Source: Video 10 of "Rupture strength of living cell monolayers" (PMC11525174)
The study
The authors grow MDCK (dog kidney epithelial) cells as a single-layer sheet between two test rods, digest away the collagen underneath so that the sheet hangs freely, then move one rod to stretch it while recording force and images. They ask how the cytoskeleton and cell-cell junctions shape the sheet's response to large deformation.

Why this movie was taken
It tests the role of keratin filaments. The cells overexpress keratin 14-R125C, a dominant mutant found in some epidermolysis bullosa patients and used here to disturb the keratin network; unmodified sheets are stretched in the same way for comparison. This is low-magnification (2x objective) bright-field imaging in a single view, with no fluorescent marker shown. The sheet is suspended between the two test rods. Stretch is a steady ramp of 1% of the starting length per second, beginning at time 0; the printed clock is in seconds, with images taken every 1 s, from -11 s to about 301 s. Scale bar 500 µm.

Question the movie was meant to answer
How does a suspended sheet of keratin-mutant cells respond to a steady, increasing stretch?

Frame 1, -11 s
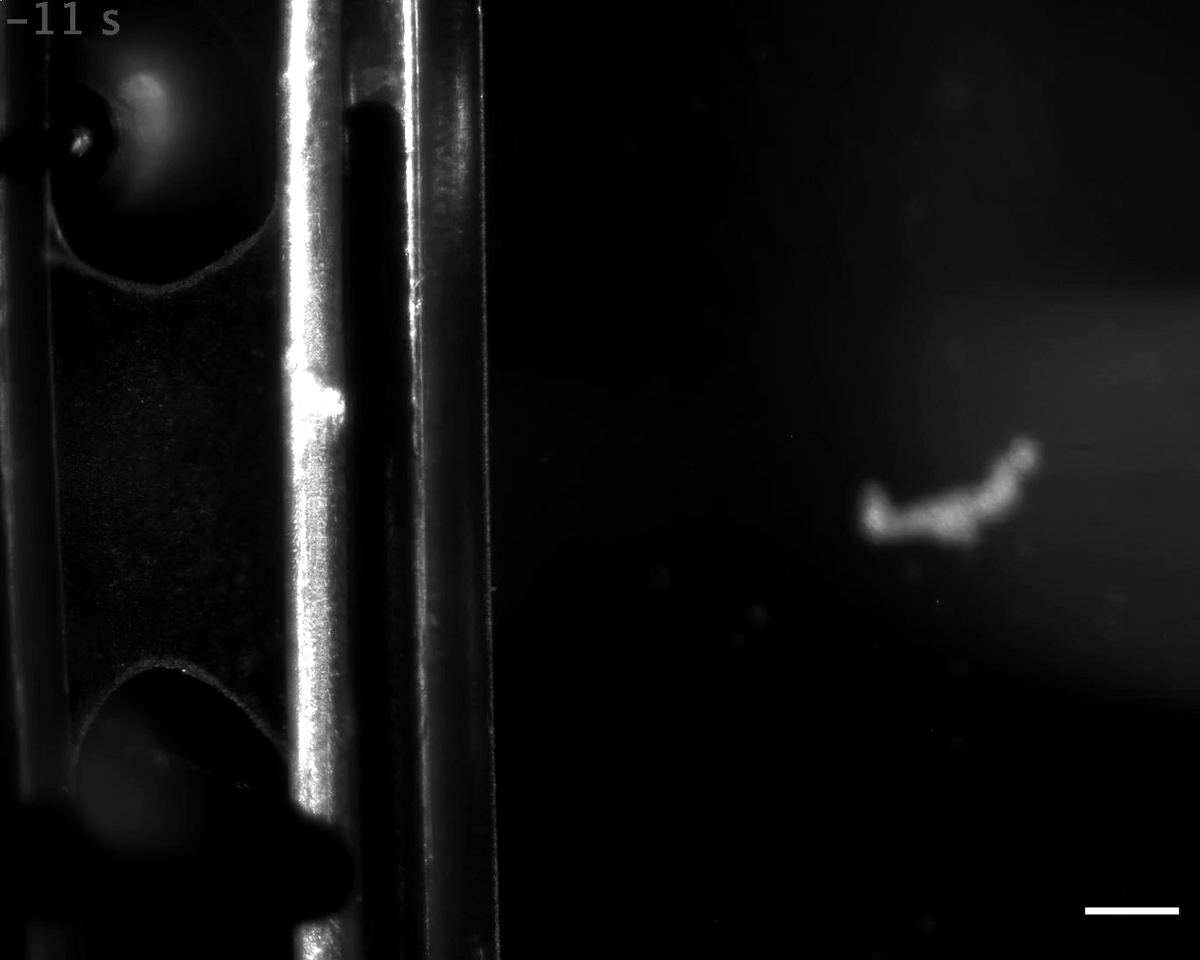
The MDCK cells form a living bridge: a one-cell-thick sheet, about 1.2 mm long and 2 mm across at its waist, spanning the gap between two rods. With the collagen digested away, any load must pass from cell to cell, through cadherin junctions coupled to actomyosin and desmosomes coupled to keratin filaments. In epithelia generally, actomyosin sets resting tension and dominates at small strains, while keratin, slack at first, is thought to take up load at large ones. Here K14-R125C, which in other keratinocyte studies collapses filaments into aggregates, should weaken that second network. The ramp therefore asks whether the sheet can still stiffen and hold together when stretched far; no keratin is visible at this magnification.

Eleven seconds before stretch, the sheet is intact, with faint, fine-grained scattering from its cells and no visible holes or cracks. Both free edges bow smoothly inward between their anchor points, the shape expected of a membrane already under tension, probably from myosin contractility, although the geometry of the original collagen support may contribute. The cells along these edges scatter more light, perhaps because the margin is thickened or slightly curled. The mutant sheet thus holds itself together at rest; its behaviour under load remains untested.

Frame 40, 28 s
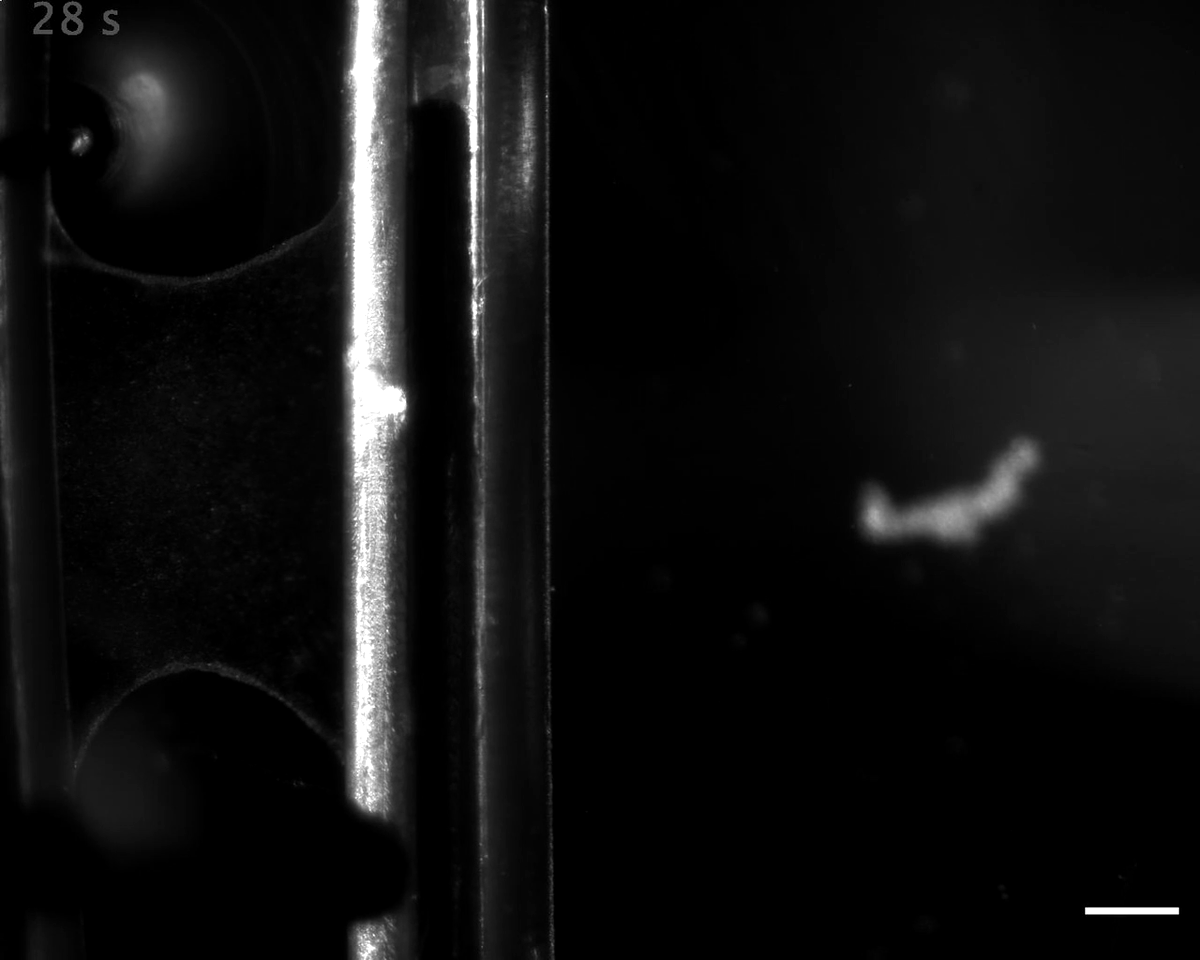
The mutant sheet is taking up the first part of the ramp as a continuous tissue, but not all of the added length is stretched cells. The rods separate from about 1.24 to 1.56 mm (roughly 26%), close to the imposed rate, while scattering specks within the sheet show its central cells stretched by only about 20%. Tissue next to the fixed rod moves steadily out from behind the rod's edge, at roughly 2-3 µm per second, adding some 0.1 mm. Either the sheet is anchored farther back on this rod or its cells are slowly being drawn off it. No crack or hole opens. In 28 s there is too little time for division or much neighbour exchange, so the cells are probably elongating and thinning.

The free edges become shallower as the rods separate, and the waist stays near 2 mm or widens slightly. The sheet therefore gains area rather than narrowing, as expected when curved edges under tension are drawn straighter and the rods hold its width.

At such strains actomyosin and cadherin junctions are thought to carry most of the load, keratin mattering later. Intact behaviour here therefore says little yet about the mutant, and force is not shown.

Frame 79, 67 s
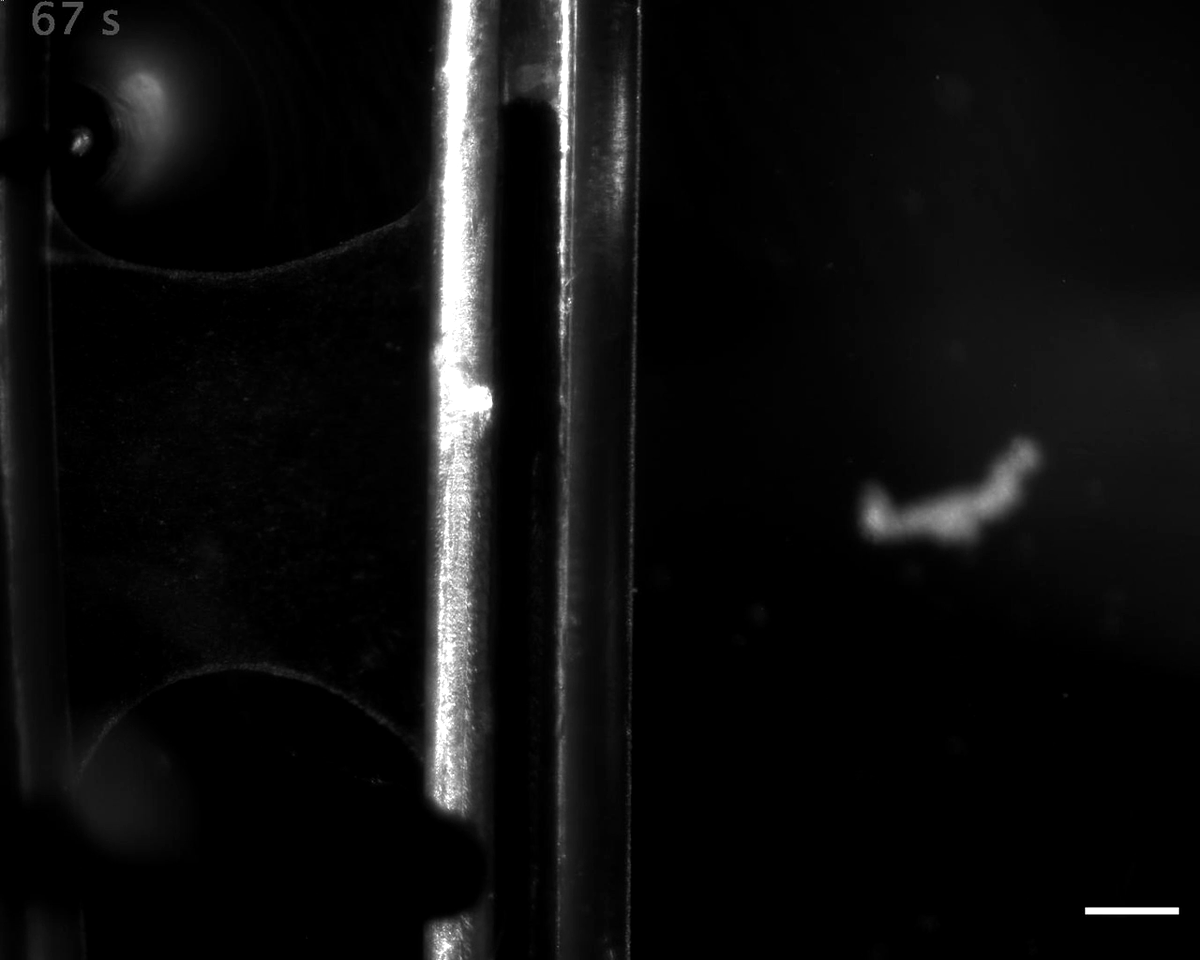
The mutant sheet is still yielding by stretching as a whole, without a visible crack in the interior or at the free margins. The rods separate from about 1.56 to 2.0 mm, roughly 63% beyond the starting length, but the central cells have been drawn out by only about 50%. Part of the difference comes from the fixed rod, where tissue keeps emerging at around 2 µm per second, by slow release or from an anchorage hidden behind the rod; the band beside the moving rod is also stretching more than the centre.

The waist stays near 2 mm while both margins are drawn into shallower arcs, so area rises almost in step with length. If the cells keep their volume, as is likely over a minute, central cells must now average roughly 65% of their original height. The sheet's weaker scattering is no measure of this, because the medium beyond the rods dims as well.

Cadherin junctions and a remodelling actomyosin cortex probably still hold this load. Disturbed keratin has not prevented moderate extension; whether it has softened the sheet cannot be judged without force.

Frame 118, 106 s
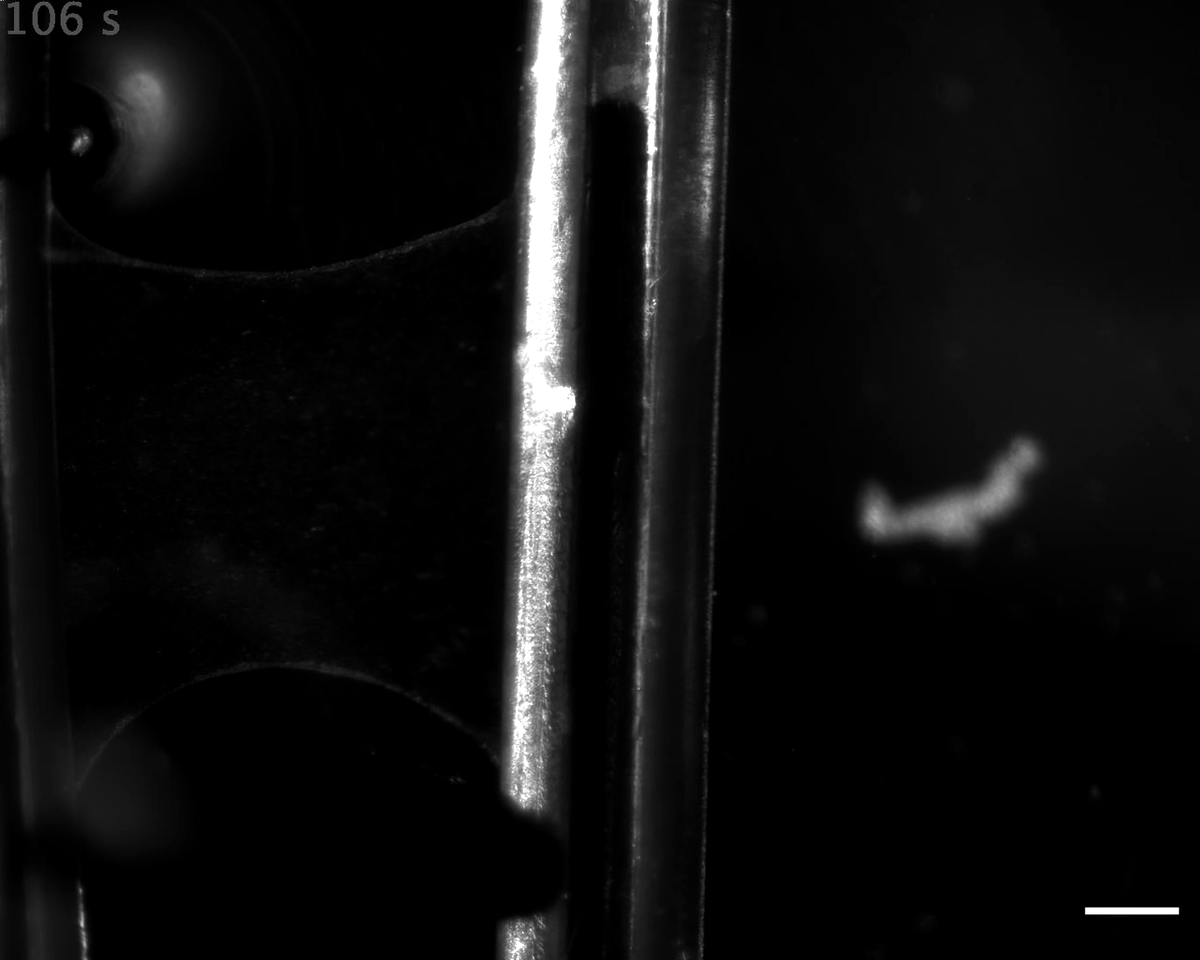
The keratin-mutant sheet spans double its starting length without visible failure, the rods going from about 2.0 to 2.5 mm apart, roughly 100% strain and close to the imposed ramp. Both free margins remain continuous and no crack opens between cells. The moving rod tilts slightly, so one side of the sheet is stretched a little more than the other. Stretch also differs along the sheet: central cells have lengthened by about 75-80%, while the band beside the moving rod has more than doubled.

The waist holds near 2.1 mm, so the cells gain area mainly along the stretch. If their volume is conserved, central cells are now probably a little over half their starting height, and those beside the moving rod thinner.

In suspended MDCK sheets, this is around the strain where keratin, linked by desmosomes, is thought to tighten and stiffen the tissue. Intact cohesion here suggests that the remaining actin, cadherin and any residual keratin links still suffice. A softened sheet would look the same without force data.

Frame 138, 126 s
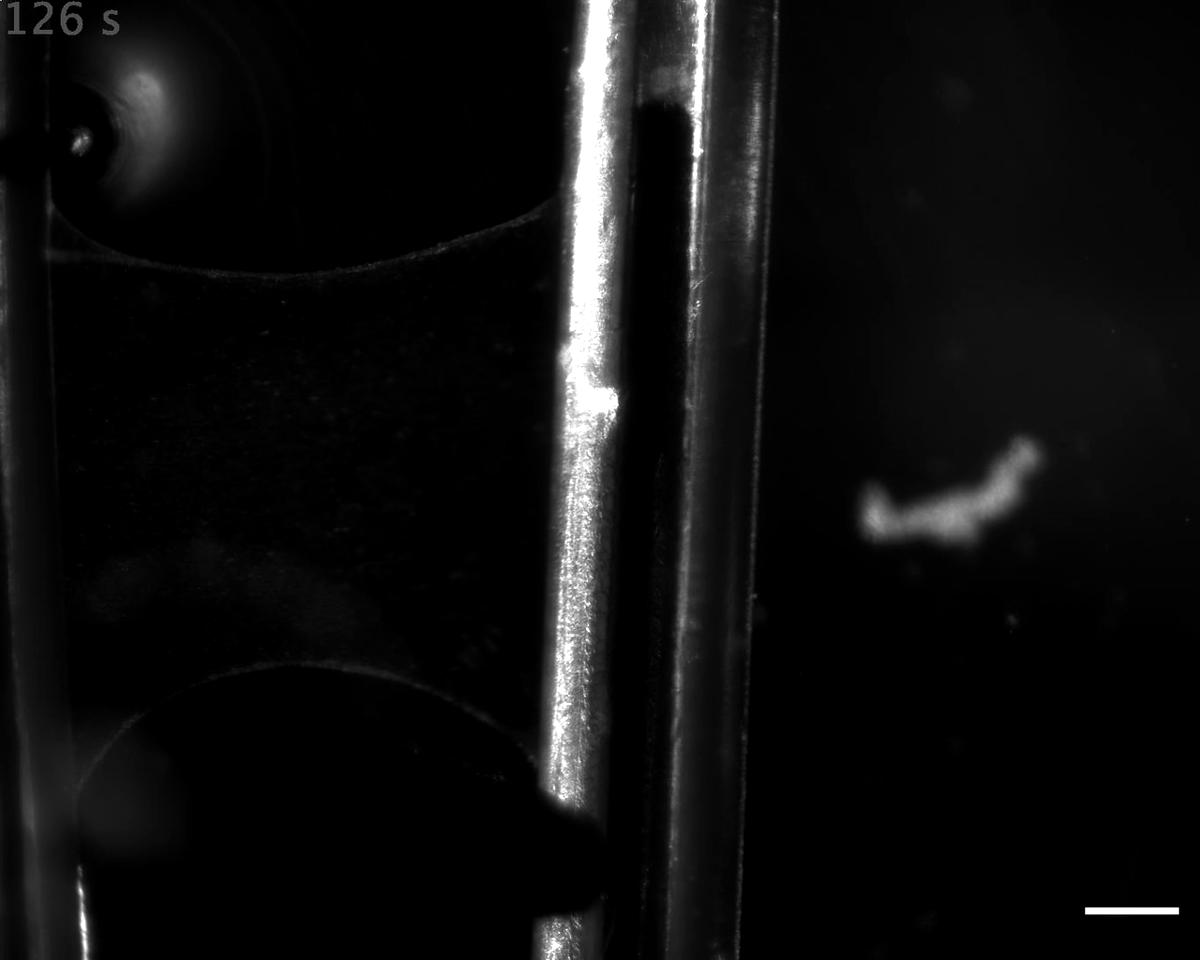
The mutant sheet has passed the doubling mark and is still extending as one cohesive tissue. It goes from about 2.5 to 2.7 mm, roughly 120% strain, at the pace of the ramp. Both free margins stay continuous and remain attached at the rods, with no visible tear or sudden recoil.

The waist holds near 2.1 mm, so the gain is again almost entirely along the stretch. The margins lengthen with the rods but keep about the same inward sag, spreading it over a longer arc. Cells along the edge are therefore probably still under tension, resisting the sheet's inward pull.

At this strain keratin is expected to bear much of the load in normal MDCK sheets. The mutant's continued cohesion means that disturbing keratin has not made the tissue fall apart at this point. Actomyosin, cadherin junctions and perhaps residual keratin-desmosome links may be sharing the load; micrometre-scale junction damage would not be resolved here.

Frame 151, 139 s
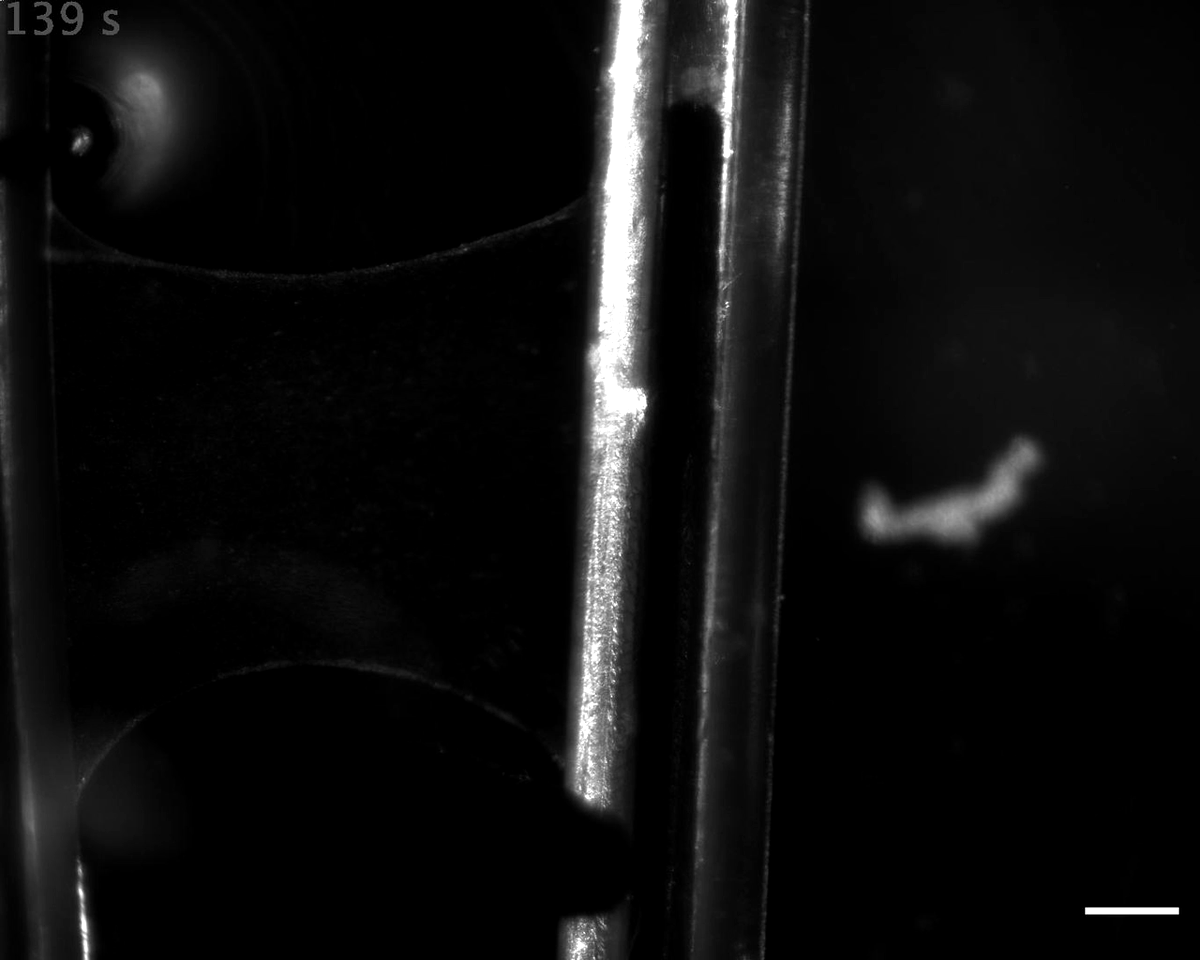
The mutant sheet continues to follow the rod without failing, and its behaviour has not changed. The rods separate from about 2.7 to 2.87 mm, roughly 130% strain, at an even pace close to the ramp. Both free margins still run to their rod anchorages, with no crack or sudden recoil that would mark a broken cell-cell contact spreading into a tear.

The waist stays near 2.1 mm, so the cells keep gaining area along the stretch. Central cells, now about twice their starting length, would at constant volume be about half their original height, drawing on stored membrane folds and a cortex that must stretch or remodel. The band beside the moving rod is drawn out further, to nearly 2.8 times, so its cells are probably carrying the largest deformation.

The smooth advance argues against tissue-scale rupture, but not against gradual softening: the rod sets the length, so a weak and a stiff sheet would extend alike. Whether the disturbed keratin still supports part of this load, or leaves it to actomyosin and cadherin junctions, remains open.

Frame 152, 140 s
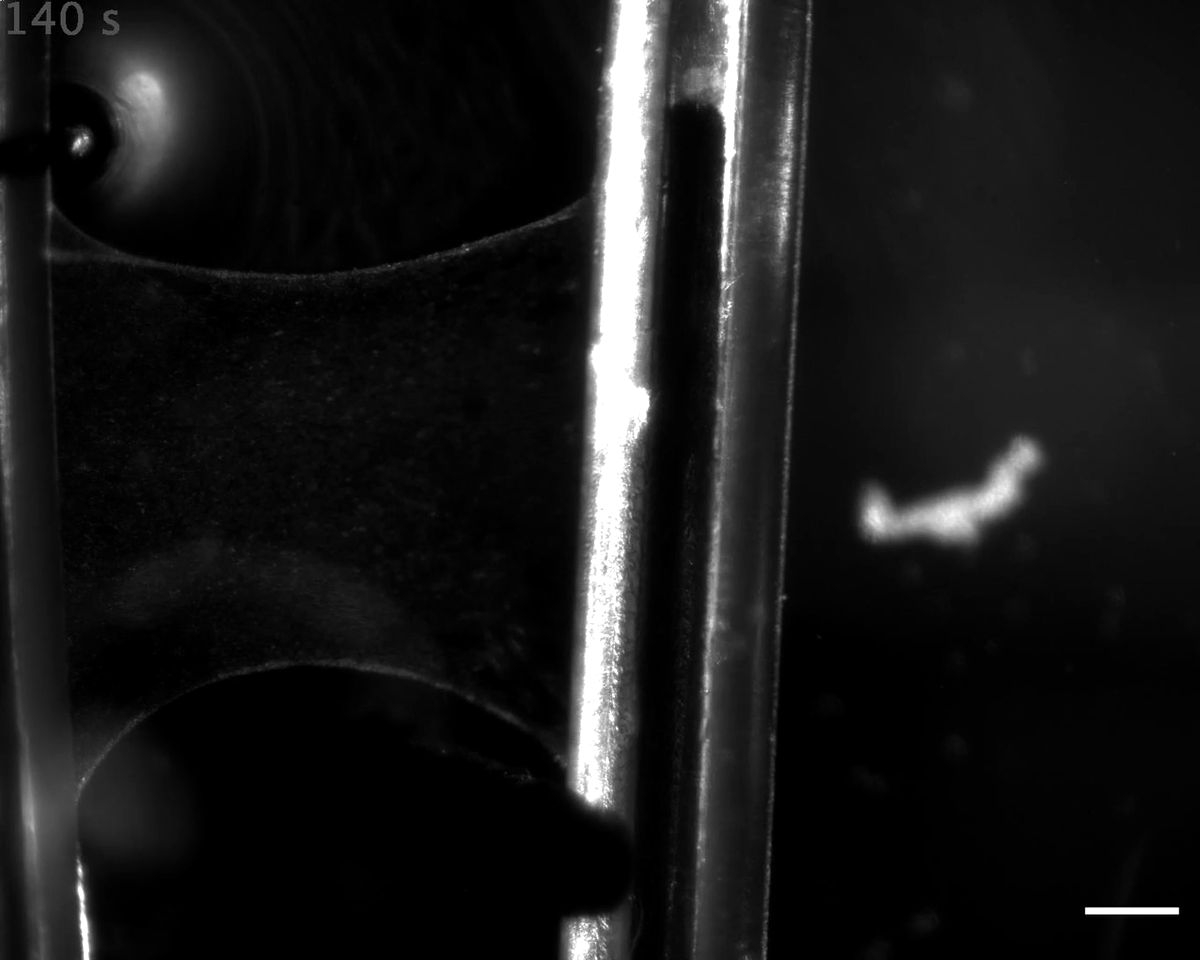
The mutant sheet does not visibly change its behaviour in this second. The moving rod advances by only about the 1% expected from the ramp, and both margins keep their arcs and anchorages. The sheet, rods and surrounding medium all brighten together, so this is a change in illumination or exposure, not cells suddenly thickening or scattering more.

The brighter view does strengthen the case for cohesion: fine-grained cell scattering can now be followed across most of the span, with no hole or crack large enough to see at this magnification. At roughly 130% strain, the junctions and the cytoskeleton behind them therefore still link the cells from rod to rod, though smaller separations and gradual softening would escape notice, especially in the glare beside the moving rod.

